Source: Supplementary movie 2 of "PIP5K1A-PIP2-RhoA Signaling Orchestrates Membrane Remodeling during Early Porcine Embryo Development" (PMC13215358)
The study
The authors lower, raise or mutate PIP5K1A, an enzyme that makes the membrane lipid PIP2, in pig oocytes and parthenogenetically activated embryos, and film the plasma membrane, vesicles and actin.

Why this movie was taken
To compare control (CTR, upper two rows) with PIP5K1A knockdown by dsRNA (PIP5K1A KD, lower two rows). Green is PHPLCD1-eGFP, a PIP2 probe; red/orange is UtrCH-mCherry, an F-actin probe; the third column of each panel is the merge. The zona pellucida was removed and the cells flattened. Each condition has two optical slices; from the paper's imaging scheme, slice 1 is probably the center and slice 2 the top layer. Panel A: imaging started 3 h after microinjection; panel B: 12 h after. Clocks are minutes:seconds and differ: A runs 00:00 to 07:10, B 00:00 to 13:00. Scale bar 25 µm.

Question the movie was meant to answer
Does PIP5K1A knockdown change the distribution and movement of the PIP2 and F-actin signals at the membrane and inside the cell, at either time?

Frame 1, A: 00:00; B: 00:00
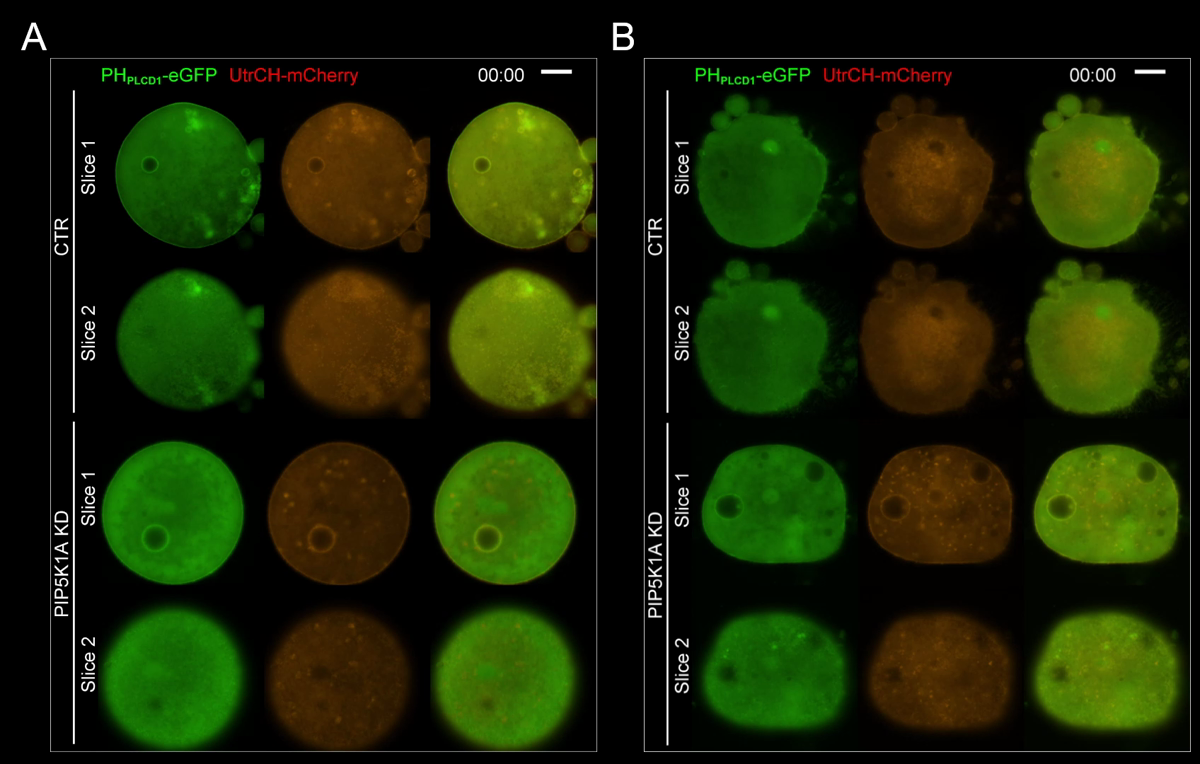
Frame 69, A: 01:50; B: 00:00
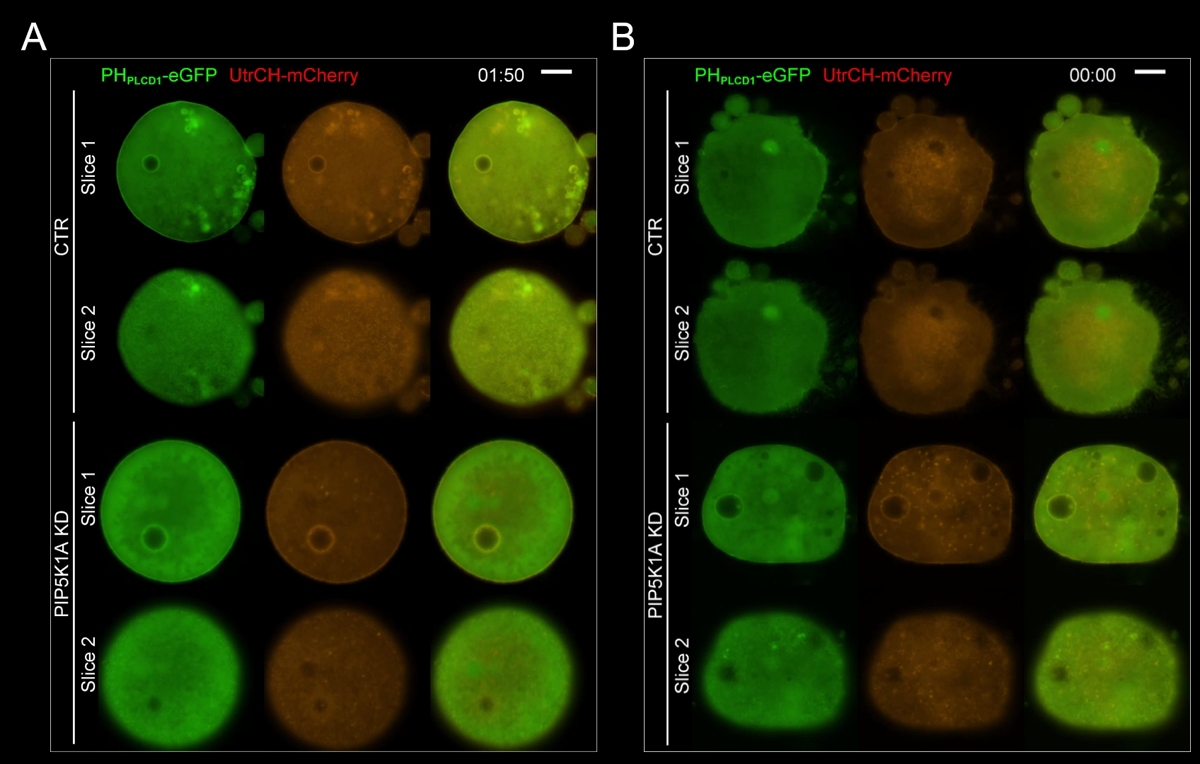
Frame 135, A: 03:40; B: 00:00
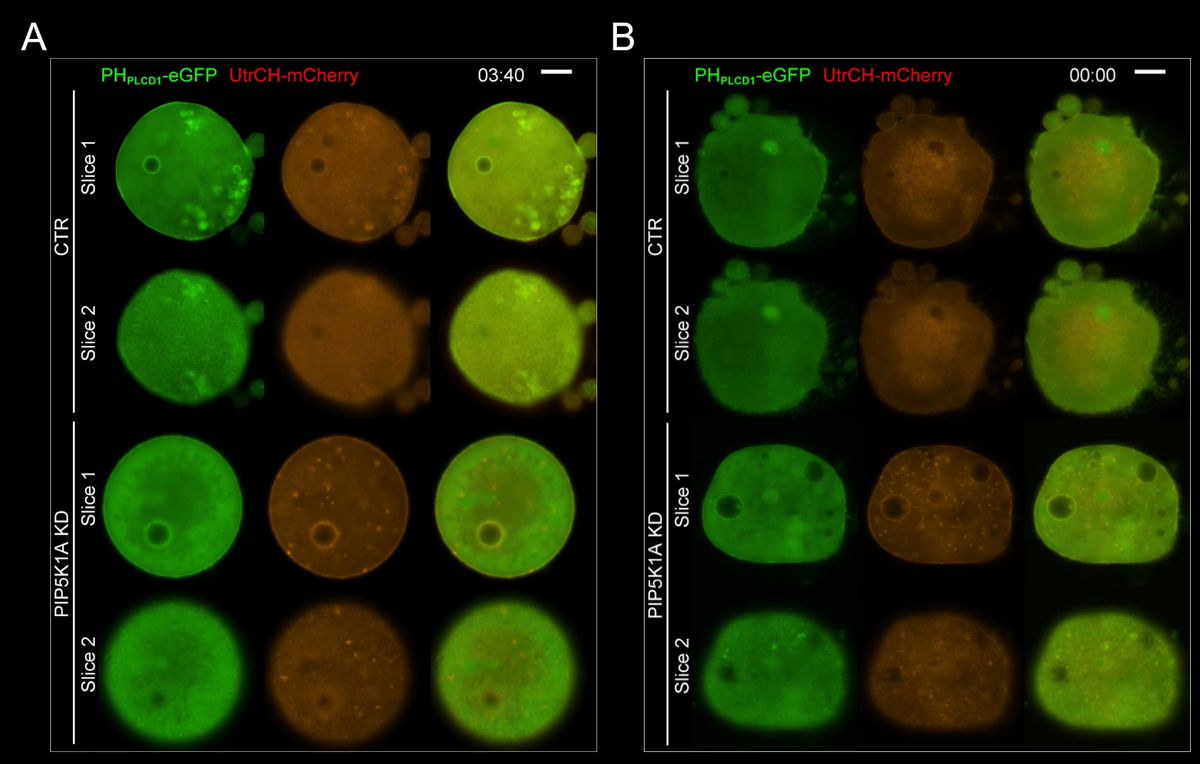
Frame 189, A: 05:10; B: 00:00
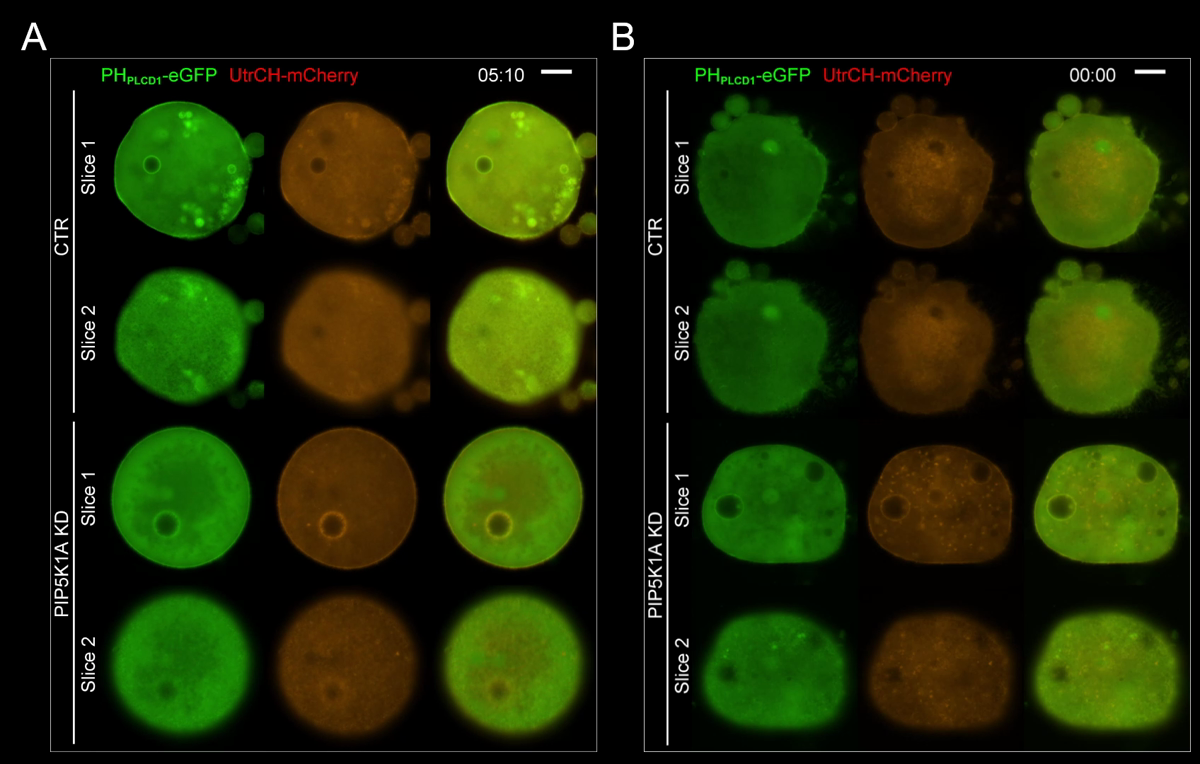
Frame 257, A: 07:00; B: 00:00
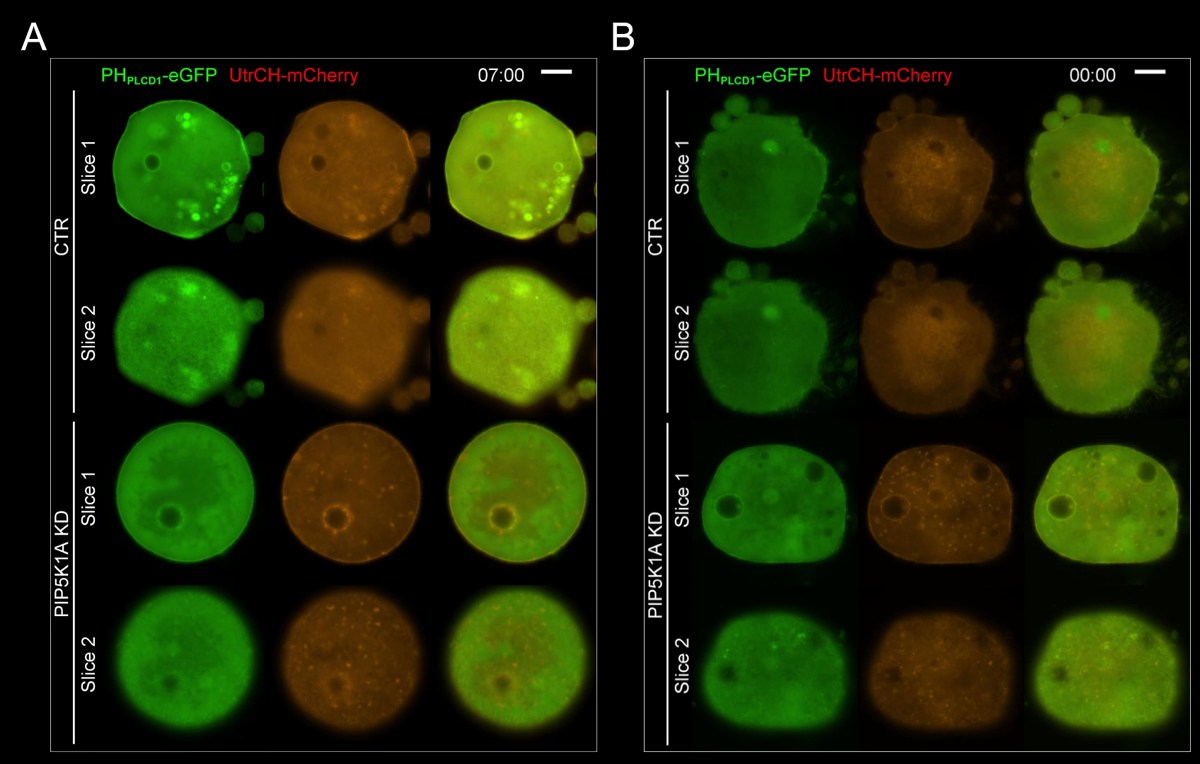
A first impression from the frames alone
Whole-cell cycle of actin foci recurring about every 3.5 min, with coarsening before each clearance. Seen: UtrCH foci are numerous near 00:00, nearly absent around 01:00-01:30, back by 02:20-03:30, sparse by 04:20-05:10 and numerous again by 06:40. In the second episode many small foci become fewer and brighter before they vanish. The cortex and vacuole coat persist, and the vacuole keeps its size, so focus drift is a weak explanation. Inference: cytoplasmic actin behaves like an excitable or relaxation system, in which patches nucleate, compete for a shared pool and then disassemble almost in synchrony. No sweeping front is evident. Limits: one knockdown cell and only three high states. Foci that come and go have also been noted in a non-knockdown embryo from the paper, so a knockdown cause is not supported.

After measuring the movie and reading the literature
Actin spots recur every three minutes in embryos
In 2 of 7 pig embryos measured, one lacking the lipid kinase PIP5K1A and one not, bright actin spots spread through the cell appear, become fewer and brighter, largely vanish and form again about every three minutes, while the membrane-lipid (PIP2) signal shows no matching cycle; the cause is untested.

The first reader's observation holds for its cell, but it is not general: 2 of 7 embryos measured show the roughly three-minute cycle.

In the PIP5K1A-knockdown cell at 3 h, cytoplasmic actin foci fill the cell, almost disappear, return, disappear and return. In the central slice their summed signal goes 116, 9, 96, 9 and 63 at about 0, 100, 215, 310 and 430 s; the top slice follows less deeply. Since both planes rise and fall together, foci are not simply crossing between them. The PIP2 channel stays flat, edges stay sharp and brightness only rises, so focus, bleaching and compression explain it poorly.

Within the one complete round, about 33 dim foci give way to 13-15 of nearly double contrast, which then fade. Some survivors themselves brighten late. Fusion and competition for shared actin were not shown: cortex and vacuole coat do not change clearly in the opposite sense. Foci of successive rounds rarely share positions. 'Almost in synchrony' needs narrowing. Sector troughs agree within about a minute in the central slice but scatter more in the top slice, and the interior peaks 50-70 s before the periphery in both, so an inside-to-outside sequence is possible.

Movie S1 panel Ba, an embryo with no knockdown and low probe level, shows three clear rounds and a weak fourth over 11 min, with autocorrelation 0.60 near 180 s in one slice and 200 s in the other. One round again narrows to few bright foci before clearing. Knockdown is therefore not needed. The rounds weaken with time, which also fits a transient after flattening.

Five cells speak against generality. The 3 h control loses its foci once as its cortex brightens; the 12 h control drifts; the 12 h knockdown varies slowly and shallowly; two high-probe embryos hold or gain aggregates, one filmed for only four minutes.

The paper plots where the dots move (Figs 1 and 4) but not their number over time, and the text and movie legends do not mention recurrence. The supplementary figure images, including S8 on calcium, were not opened. The nearest paper opened describes sequential actin cycling through mitochondria in HeLa cells; mouse zygotes show cortical pulses of about 150 s. What is left as new is the recurring rounds of cytoplasmic foci in a mammalian embryo, within the open literature searched.

Cause and mechanism are untested. Calcium and actin imaged together in full stacks for 30 min, with Arp2/3 or formin inhibition in many embryos, would separate a sustained oscillator from a handling response.

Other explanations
1. Transient response to handling (zona removal, centrifugation, cytochalasin washout, flattening) or to probe expression, about 30%: all cells were handled so, and S1 Ba damps; it could itself be the trigger of the best explanation. High UtrCH gives aggregates without a cycle. Untested.
2. Calcium-driven actin reset, about 25%, a possible timer within the best explanation: minutes-long recovery fits; the paper only has static Fluo-4 in 2-cell embryos. Untested.
3. Actin cycling on mitochondria, about 15%: no mitochondrial label. In somatic cells actin moves sequentially among subpopulations; the inside-before-outside timing here leaves some room for a sequence.
4. Focus drift or foci crossing the plane, about 5%: both planes rise and fall together, edge and vacuole steady in the KD cell. Less well excluded in S1 Ba, where edge sharpness drifts from 0.107 to 0.066 and back to 0.09, though slowly and not with the cycle.
5. Independent foci fluctuating by chance, about 7%: 33 to about 6 foci with both planes in phase argues against; not tested with surrogates.
6. Codec, scaling, bleaching, <3%: green channel of the same cell flat, repeats removed, median monotonic.

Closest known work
PMC5056443 (opened at passages): F-actin cycles on and off mitochondrial subpopulations, ~3-5 min on each, whole network in 14 min; blocked by Arp2/3 and formin inhibitors; 86.8% of 114 HeLa cells. Same: recurring non-cortical actin assembly. Differs: somatic cells, sequential among neighbours, identified organelle. This is the nearest paper opened.
PMC8982894 (opened at passages): periodic cortical contractions in mouse, ~150 s in zygotes, 13 of 27 zygotes analysed give a period. Same: mammalian one-cell stage, similar timescale, not every cell. Differs: cortical contraction by flow, not cytoplasmic foci.
Not opened, abstracts only: PMC11076292 (interphase actin wave), PMC5140269 (calcium-mediated actin reset), PMC9206115 (cortical Rho/F-actin excitability).
Left as new: repeated rounds of cytoplasmic actin foci across a one-cell mammalian embryo, with few bright foci before clearance. Not found in ten open-access searches; other literature not covered.

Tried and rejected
Clock-derived frame list in a check over-counted time steps (52 instead of 44); a check replaced it. PIP2 as co-oscillator: flat in KD; in S1 Ba only slow drift. Reuse of the same sites: low correlation. Angular sweep: no order found; radial inside-to-outside lag not excluded. Shared pool with cortex or vacuole coat: changes too small and inconsistent. CTR 3 h as an oscillator: one decline only. Knockdown-specific cycle: rejected by S1 Ba. Not done: surrogate significance test, site-memory test in S1 Ba, S1 panels A and C-F.

